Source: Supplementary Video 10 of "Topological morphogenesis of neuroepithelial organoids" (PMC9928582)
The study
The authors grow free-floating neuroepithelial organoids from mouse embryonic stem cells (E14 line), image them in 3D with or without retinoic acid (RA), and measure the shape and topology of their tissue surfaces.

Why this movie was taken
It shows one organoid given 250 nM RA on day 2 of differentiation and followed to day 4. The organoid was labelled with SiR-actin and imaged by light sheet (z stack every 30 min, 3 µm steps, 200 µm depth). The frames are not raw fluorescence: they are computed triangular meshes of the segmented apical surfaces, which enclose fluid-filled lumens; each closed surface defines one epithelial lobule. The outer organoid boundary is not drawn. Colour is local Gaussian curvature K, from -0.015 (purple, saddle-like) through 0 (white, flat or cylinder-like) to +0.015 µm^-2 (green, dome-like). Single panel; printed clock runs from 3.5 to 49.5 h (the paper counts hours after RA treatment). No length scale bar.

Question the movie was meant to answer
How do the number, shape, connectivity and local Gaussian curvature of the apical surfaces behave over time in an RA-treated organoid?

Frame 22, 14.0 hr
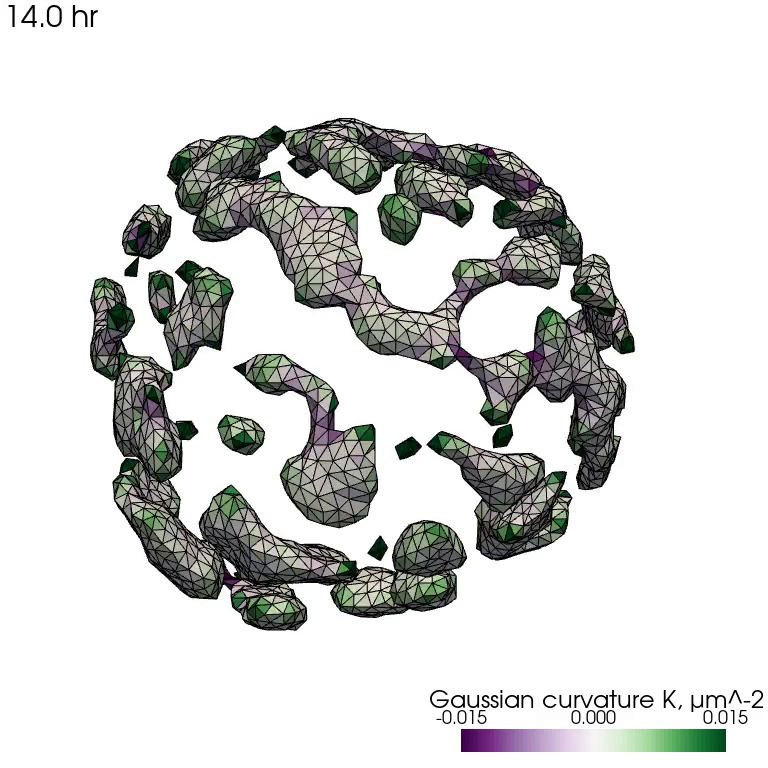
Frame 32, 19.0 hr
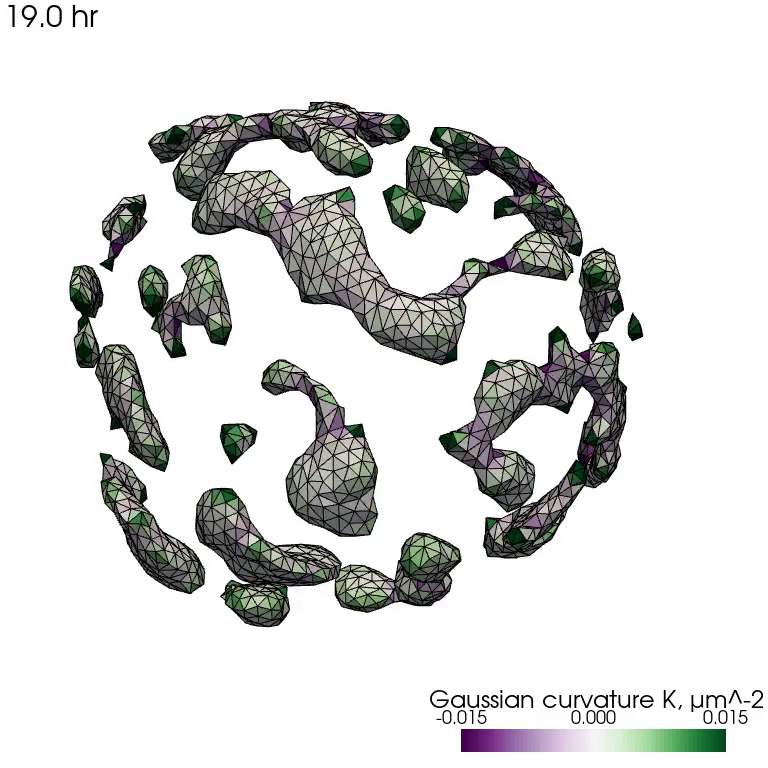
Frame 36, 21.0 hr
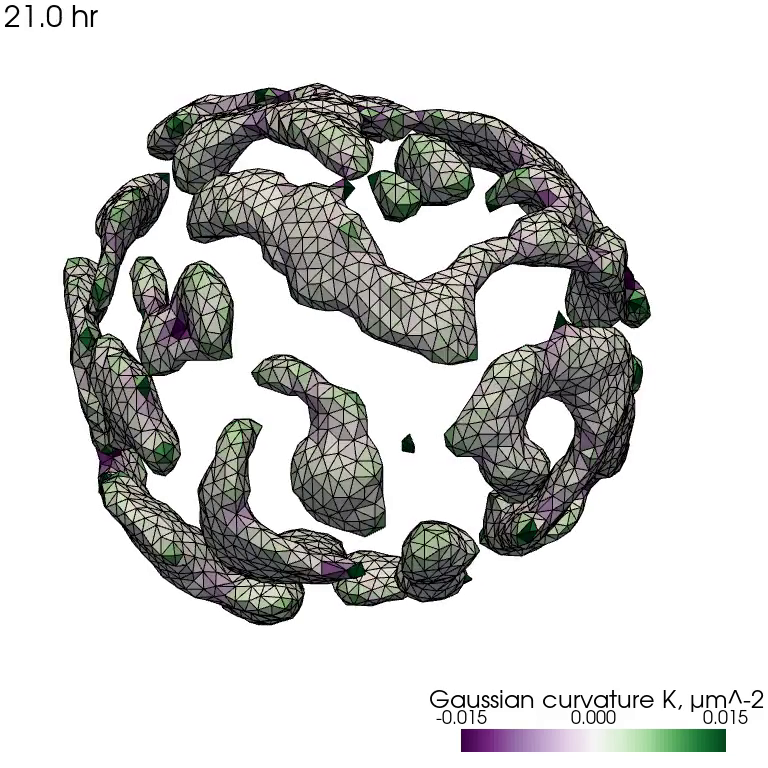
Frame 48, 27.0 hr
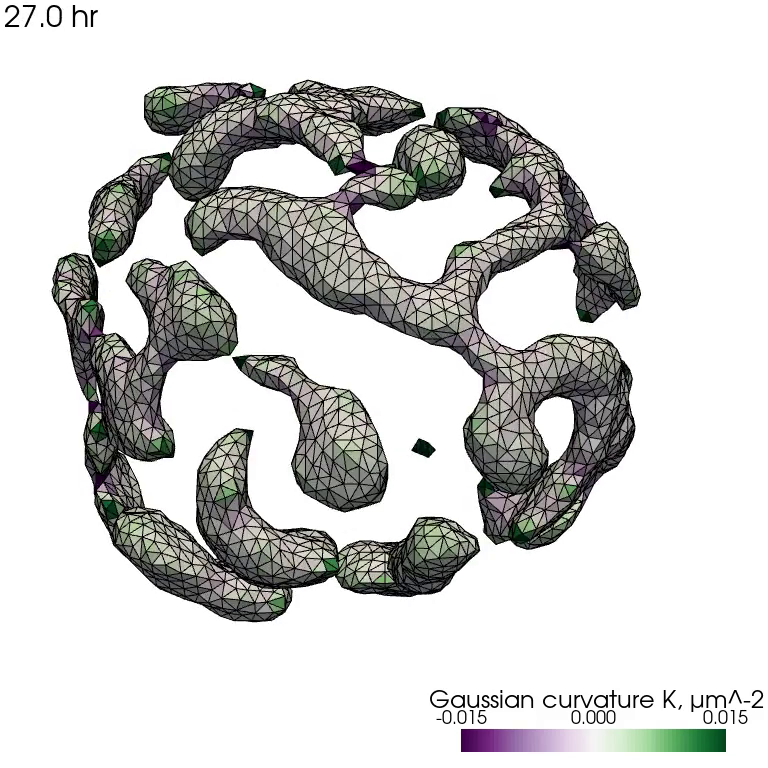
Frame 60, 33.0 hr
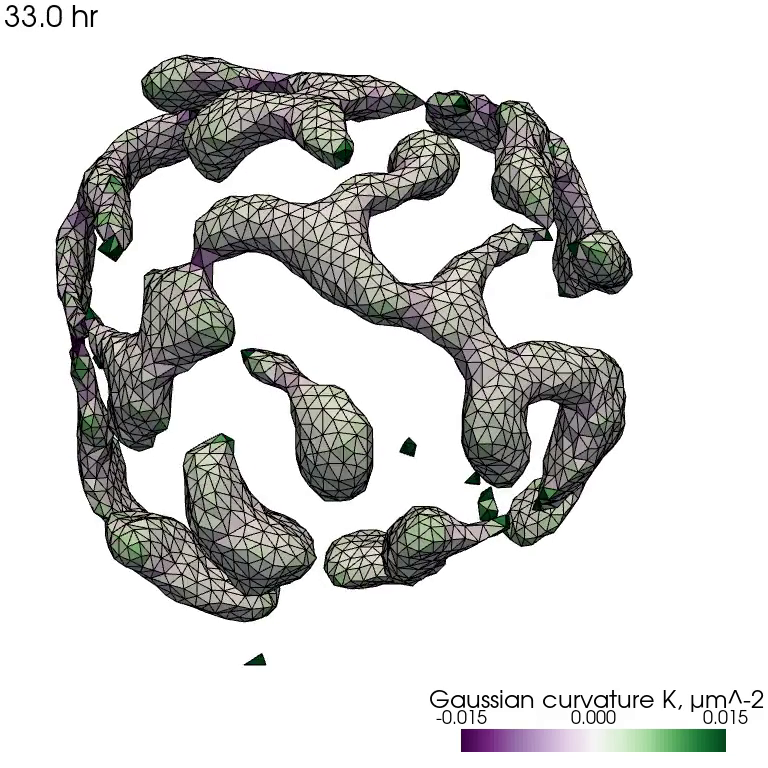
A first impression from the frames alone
Small lumens may act as stepping stones between large lumens. Seen: the small elongated pocket reaches toward the broad lumen at 12.5 h and joins it by 14.0 h. Its former position is then occupied by the broad lumen's narrow tip, and that tip meets the two-pronged lobule at 33.5 h. A second small pocket sits between the trunk's lower end and a peripheral lumen when that link forms at 12.5-14.0 h. The round pocket lies between arch and trunk at most of their later contacts. Inference: large lumens may bridge tissue by recruiting intervening pockets instead of extending all the way. The absorbed pocket would also leave a narrow neck, offering a geometric explanation for the broad lumen's lasting bulb-and-neck shape.

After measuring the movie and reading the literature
One small lumen becomes a larger lumen's neck
In one mouse neural organoid a small pocket fused with a larger pocket, became its narrow neck and later touched a neighbour, but large pockets joined each other directly about as often as through a small one, so this looks like the ordinary merging that the paper already reports.

The local description is mostly right, in one organoid. A small pocket, A, is separate from the broad lumen until frame 21 of Video 10 and one component with it from frame 22. It becomes the broad lumen's neck and tip. Raw actin agrees once frames are matched: the dimmest point between them rises from 1.35 times background to 4.1 at frame 22 and stays at or above 2.9. In Video 6, the same organoid, they touch in 41 of 41 frames. Pocket B likewise carries the trunk's link to a peripheral lumen, with losses.

Two points need correcting. The contact with the two-pronged lobule does not begin at 33.5 h; it comes and goes, in 11 of 37 frames of Video 6 from frame 25, and the raw brightness there is inconclusive. And Video 10 has segmentation steps of 28-45% in area that Video 6 lacks, which explain A's apparent release at frames 27-30. The printed clocks of Videos 10 and 6 differ by 4 h; raw frames run 7 later in 9 of 16 matches, with weak late matches.

The general claim is not supported. A 3D lineage and ablation cannot be done with these files. In projection, for the earliest start, 9 of 14 large-large joins included direct contact and 8 of 14 a small lumen. At later starts direct joins were as common or commoner. Gaps holding a pocket joined 2 of 3 against 12 of 15 for empty gaps, P = 0.60. An untreated organoid joined directly in 8 of 9. A size shuffle also found no excess of small bridges, and more large-large contacts than shuffled at all eight starts. Very few gaps held a pocket, so a modest effect could be missed; and where an occupied, longer gap did join, a small lumen carried it. Position alone predicts that. One speck bridged nothing.

The simplest explanation is serial fusion by proximity, which the paper states, counts, illustrates and models. Extended Data Figs 3, 4 and 6 follow lobule number or its energetic counterpart in the live-imaged organoids. Isolated microlumens joining a network are also known in pancreas. What remains new is one pocket's history. Its cause, whether its strands are open lumen, and whether its absorption explains the lasting neck are untested.

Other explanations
1. Large lumens preferentially bridge through pockets (about 7%). For: pockets A and B, plus pocket C taken into the lower crescent at frames 33-34; joins across occupied gaps at starts 12-16 went via small lumens, 4 of 4 joined pairs counting repeats. Against: no enrichment, direct joins as frequent, unused speck.
2. Segmentation artefact for A's join (about 3%). For: threshold steps make and break links in Video 10. Against: raw strand, 41 of 41 frames in Video 6. B's losses and A's intermittent second contact are threshold-sensitive.
3. Overlap at different depths (about 5%). For: projections only. Against: one continuous curved strand in raw and mesh. Not excluded without z stacks.

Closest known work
PMC9928582 (source, opened): nearest. Same event class: small lobules fuse into tubes. Left as new: only the history of one pocket that becomes a neck.
PMC6080801 (opened, passages): pancreas; isolated microlumens connect to a burgeoning network, modelled as noisy, redundant connection. Same idea; other tissue, no single pocket followed.
PMC12238380 (opened, passages): lumen nucleation and fusion in MDCK, pancreatic and epiblast spheres; ends in one lumen; no intervening-pocket role in the passages read.
PMC11269295 (not opened; abstract opening only): lumen-forming mechanisms in pancreatic cancer organoids.

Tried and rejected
Preferential bridging: size shuffle and gap-occupancy test, neither supports it. In a check the size cut was the median, and A was above the all-lumen median, so A may not have counted as small; a check fixes this with an absolute cut. The 22-of-37 contact count in my first draft was wrong (two directions counted); corrected to 11 of 37. Same-index timing of Video 4 replaced by the +7 offset. A's release at frames 27-30 rejected as biology. Lobule-side brightness inconclusive: 1.43 at frame 30 and 1.54 at 53 are no higher than before the join. A check gave no output.

